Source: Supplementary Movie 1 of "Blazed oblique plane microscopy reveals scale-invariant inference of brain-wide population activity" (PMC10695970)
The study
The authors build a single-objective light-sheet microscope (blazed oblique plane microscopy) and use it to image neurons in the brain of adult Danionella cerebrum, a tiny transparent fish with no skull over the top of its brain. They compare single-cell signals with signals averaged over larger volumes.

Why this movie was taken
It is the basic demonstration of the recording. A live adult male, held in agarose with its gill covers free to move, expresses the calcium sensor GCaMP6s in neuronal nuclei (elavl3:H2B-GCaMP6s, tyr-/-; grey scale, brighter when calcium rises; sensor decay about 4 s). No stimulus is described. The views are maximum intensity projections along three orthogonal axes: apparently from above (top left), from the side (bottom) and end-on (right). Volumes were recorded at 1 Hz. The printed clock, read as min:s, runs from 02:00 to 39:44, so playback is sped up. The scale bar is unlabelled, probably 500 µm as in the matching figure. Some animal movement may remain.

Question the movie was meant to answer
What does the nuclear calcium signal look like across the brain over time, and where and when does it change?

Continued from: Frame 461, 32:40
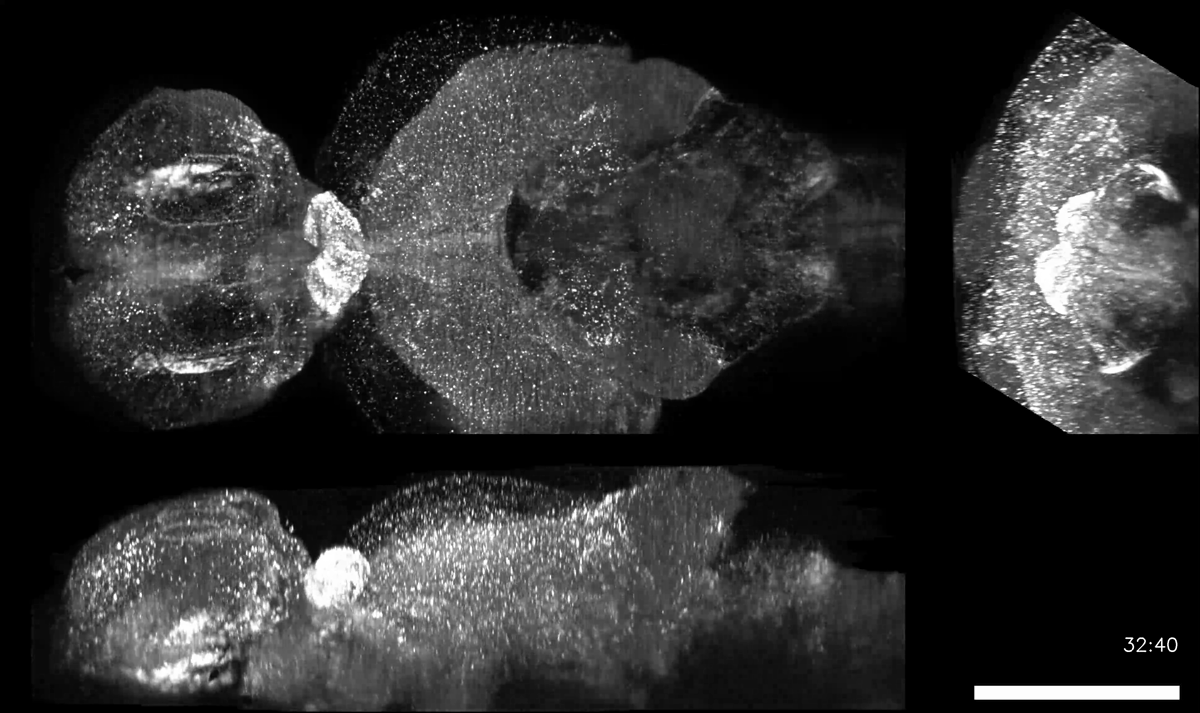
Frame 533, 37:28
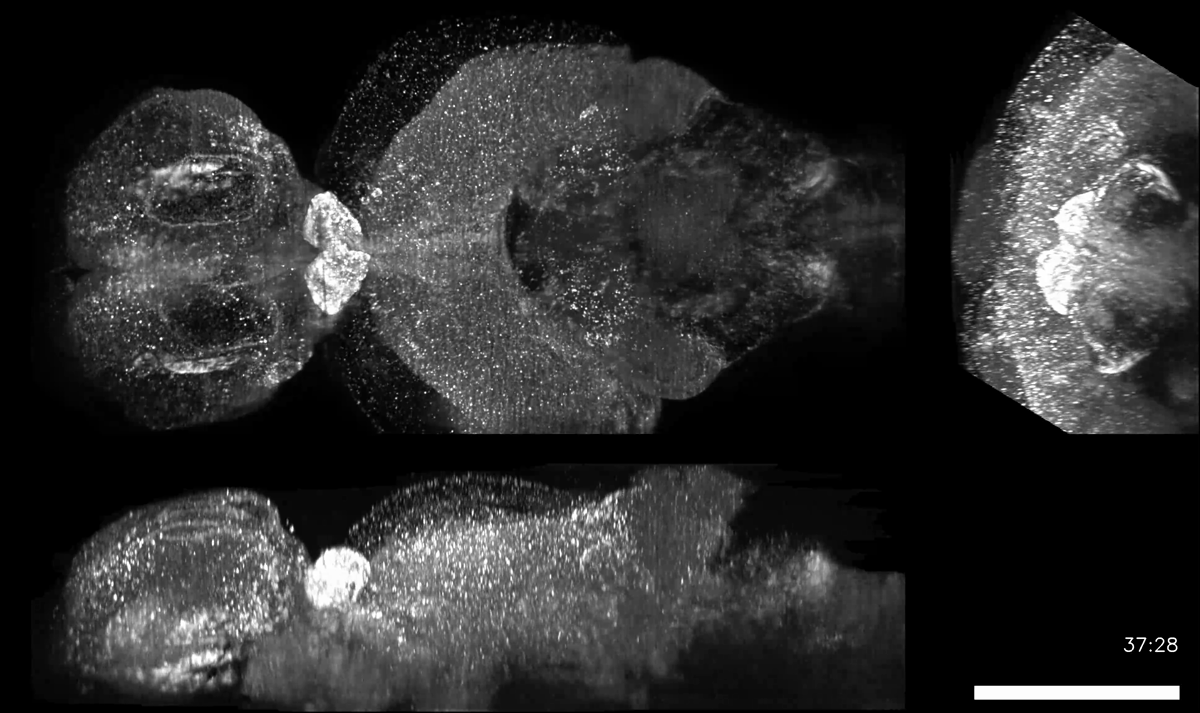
The telencephalon returns to shifting local activity, with no large event. Nuclei at its posterior edge, including deeper ones, are prominent by 33:28. At 35:04 many more nuclei are bright across both hemispheres, at the front, the rear and around the core, for a few samples; this has thinned by 35:52. The diencephalic patch shows no matching burst, again favouring local telencephalic excitation. Posterior and deep nuclei persist more clearly than the front at 37:28, though the front margin of the telencephalon has been set back since the third event, so front and rear can no longer be compared evenly.

A focal midbrain event passes without the telencephalon: from 33:56 to 34:08 a deep group under the rear of the tectum flares, about twice as strongly on one side, with a weak flash behind the habenulae. It resembles the 26:24 flash, so these cells seem to form a recurring unit, perhaps sensory or premotor.

The deep telencephalic bands are dimmer by 37:28 than at 32:40, when they were still raised from the third event, so this is mostly a slow return. The habenulae keep a steady balance of centre and rim, also at 35:04, and the caudal hindbrain groups fluctuate as before. The tectal outline is stable through the interval.

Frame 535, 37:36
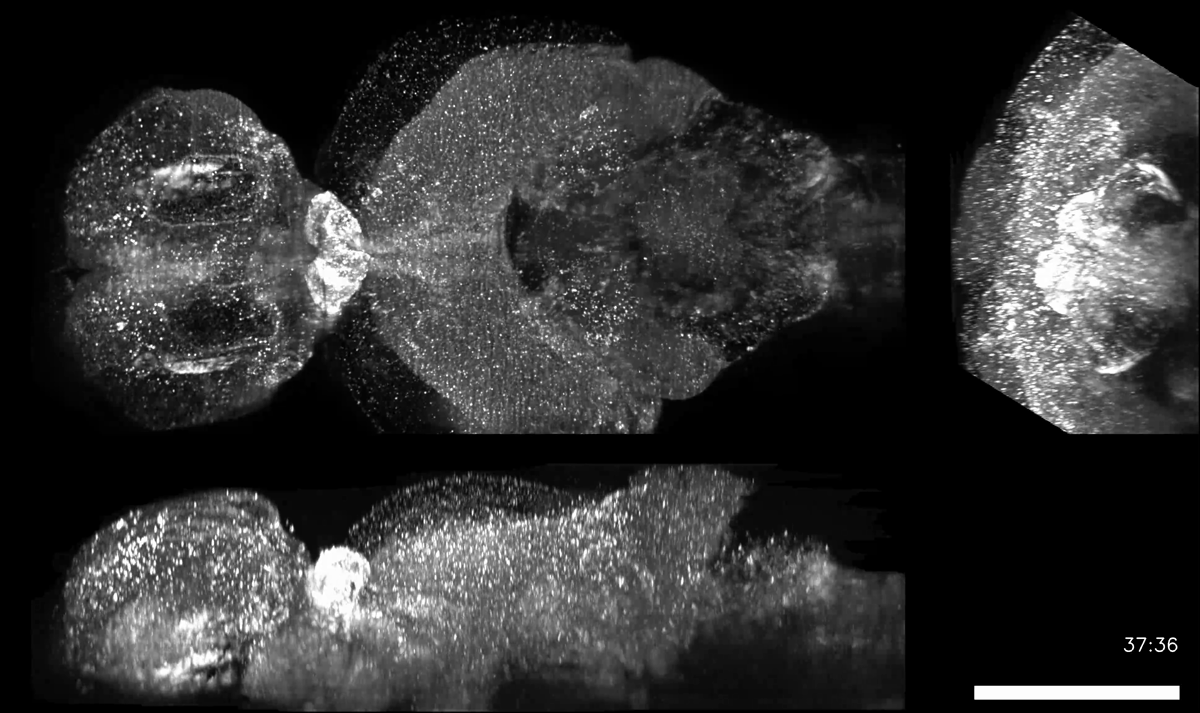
A fourth movement-linked calcium event now recruits the telencephalon, deep diencephalon, probable cerebellum and hindbrain, but it is much weaker than the previous three. Here movement is visible before the rise. At 37:32 one edge of the tectum and cerebellum shifts and nuclei are streaked, yet the telencephalon is still near its 37:28 level and the deep midline only a few per cent up. By 37:36 the outlines are restored to their 37:28 state; the anterior telencephalon is up by nearly 30%, the diencephalic patch and probable cerebellum by just under 20%, the hindbrain margins by about a quarter and the deep midbrain by a tenth. This is closer in size to the 13:12 event than to 17:44 or 31:36. The outer tectal rim changes little.

This order makes movement feedback more plausible as a contributor, but does not establish it: nuclear calcium lags firing, so an arousal or motor command could have come first. The small size suggests that a movement need not bring a full-scale brain event.

The habenulae split again, the centre brightening by about a fifth and the rim dimming by about a tenth, which extends the opposed pattern to weak events. The caudal hindbrain groups show no clear change.

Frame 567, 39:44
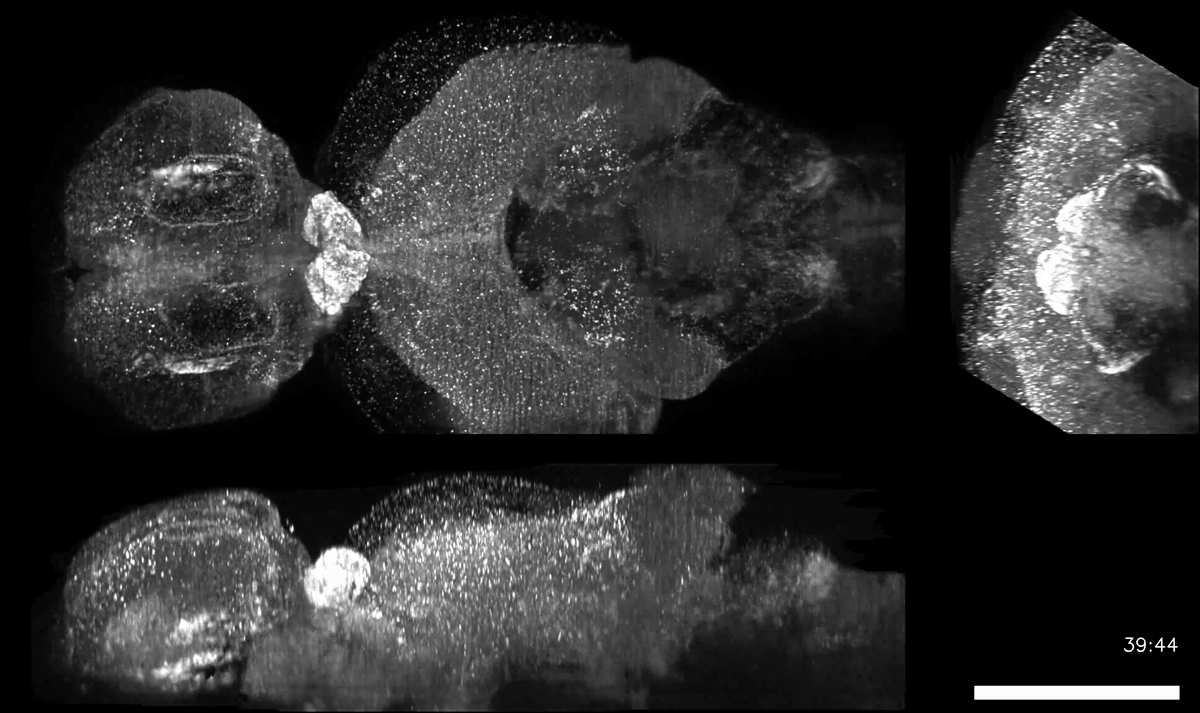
The brain settles quickly from the fourth event back into local telencephalic activity. The anterior telencephalon, deep midline and probable cerebellum all lose most of their rise within about 8 s, together, while the hindbrain margins take longer. So this weaker event lacks the prolonged diencephalic and telencephalic tail of the large ones, which fits sustained firing being triggered only by stronger recruitment.

The telencephalon is sparser at 38:20. Its posterior and deep nuclei stand out again at 39:00 and thin by 39:44. No deep midline burst is visible, so recurrent local excitation remains a plausible driver. The deep telencephalic bands are dim by the end.

The habenular rim is back to its earlier level by about 37:56 and the centre follows, after which both stay nearly steady; at 39:44 the habenulae are no brighter than before the event. Their recovery is again a return to balance, and a rebound above baseline is not seen here.

The caudal hindbrain groups brighten a little around 37:56 and are low at 39:44, within their usual fluctuation. Midbrain nuclei flanking the midline gap stay bright at the end, while the probable cerebellum is quiet, so this calm is regional and not brain-wide silence.

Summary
Neurons in this brain work in two overlapping modes. Most of the time local circuits, especially in the telencephalon, brighten and fade in shifting anterior and posterior groups, probably kept going by recurrent excitation. Small midbrain groups also flash alone, as at 05:12, 26:24 and 34:00. This is interrupted by coordinated events: weaker ones around 09:04, 11:20, 13:12, 15:00 and 37:36, and three large ones at 17:44, 27:08 and 31:40. The large events recruit telencephalon, deep diencephalon, midbrain and hindbrain, while the outer tectal rim changes little. They and several weaker ones accompany visible movement, though 13:12 and 15:00 do not, so arousal with struggling is plausible but unproven.

After each large event, cells deep in the midbrain faded within seconds, the telencephalon more slowly, and a diencephalic patch before the habenulae more slowly still. Later small rises (18:44, 28:12, 32:16) coincide with a displaced tectal margin returning to place, so they probably go with further movement. In every coordinated event a central part of the habenulae brightened while the outer rim dimmed, then recovered. By 39:44 the telencephalon is sparse again, but midbrain nuclei remain bright.

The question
Partly answered. Nuclear calcium appears as scattered single-nucleus fluctuations, strongest in the telencephalon, punctuated by irregular multi-region events. At the peak of the first two large events about 70% of the telencephalic nuclei examined rose by more than 30%, against about a third in the weaker ones at 13:12 and 37:36 and about a tenth or fewer in the outer tectal rim. Displacement cannot explain this, but it matters: the front margin of the telencephalon stays set back after 31:36, so its later dimness is not simply less firing. Which region leads is not settled: deep cells were ahead at 17:40, but rose with the telencephalon at 27:00 and 31:36. The movie shows one volume every 4 s, and maximum projections overlay depths and hide dim cells, so the difference between single-cell and averaged signals can be judged only roughly.

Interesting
First, the habenulae hold two opposed populations, which a whole-habenula average would largely cancel. The rim dims by about 10 to 25% as the centre brightens by 10 to 30%, also at 13:12 without visible movement. I am fairly sure of the pattern, less so whether deeper cells seen through the habenulae add to the bright centre. Before the third event the split began about 16 s early. In zebrafish the dorsal raphe has separate locomotion-excited and locomotion-inhibited cells, and its loss weakens habenular movement responses (PMC13376501), so raphe input is one candidate. Single-cell traces by depth, then silencing raphe or forebrain input, would test this.

Second, the diencephalic patch outlasts both the midbrain and the telencephalon after large events, but not after the weak one at 37:36. It may hold an aroused state once recruitment is strong enough. Slow nuclear calcium could mimic part of this; a faster cytosolic sensor and graded optogenetic activation would separate them.

Third, the tectum is largely spared. In larval zebrafish many tectal neurons receive inhibition locked to swimming (PMC10667368), which could contribute here. Recording tail and eye movements in the dark and in light would show whether the tectum is suppressed or merely unstimulated.

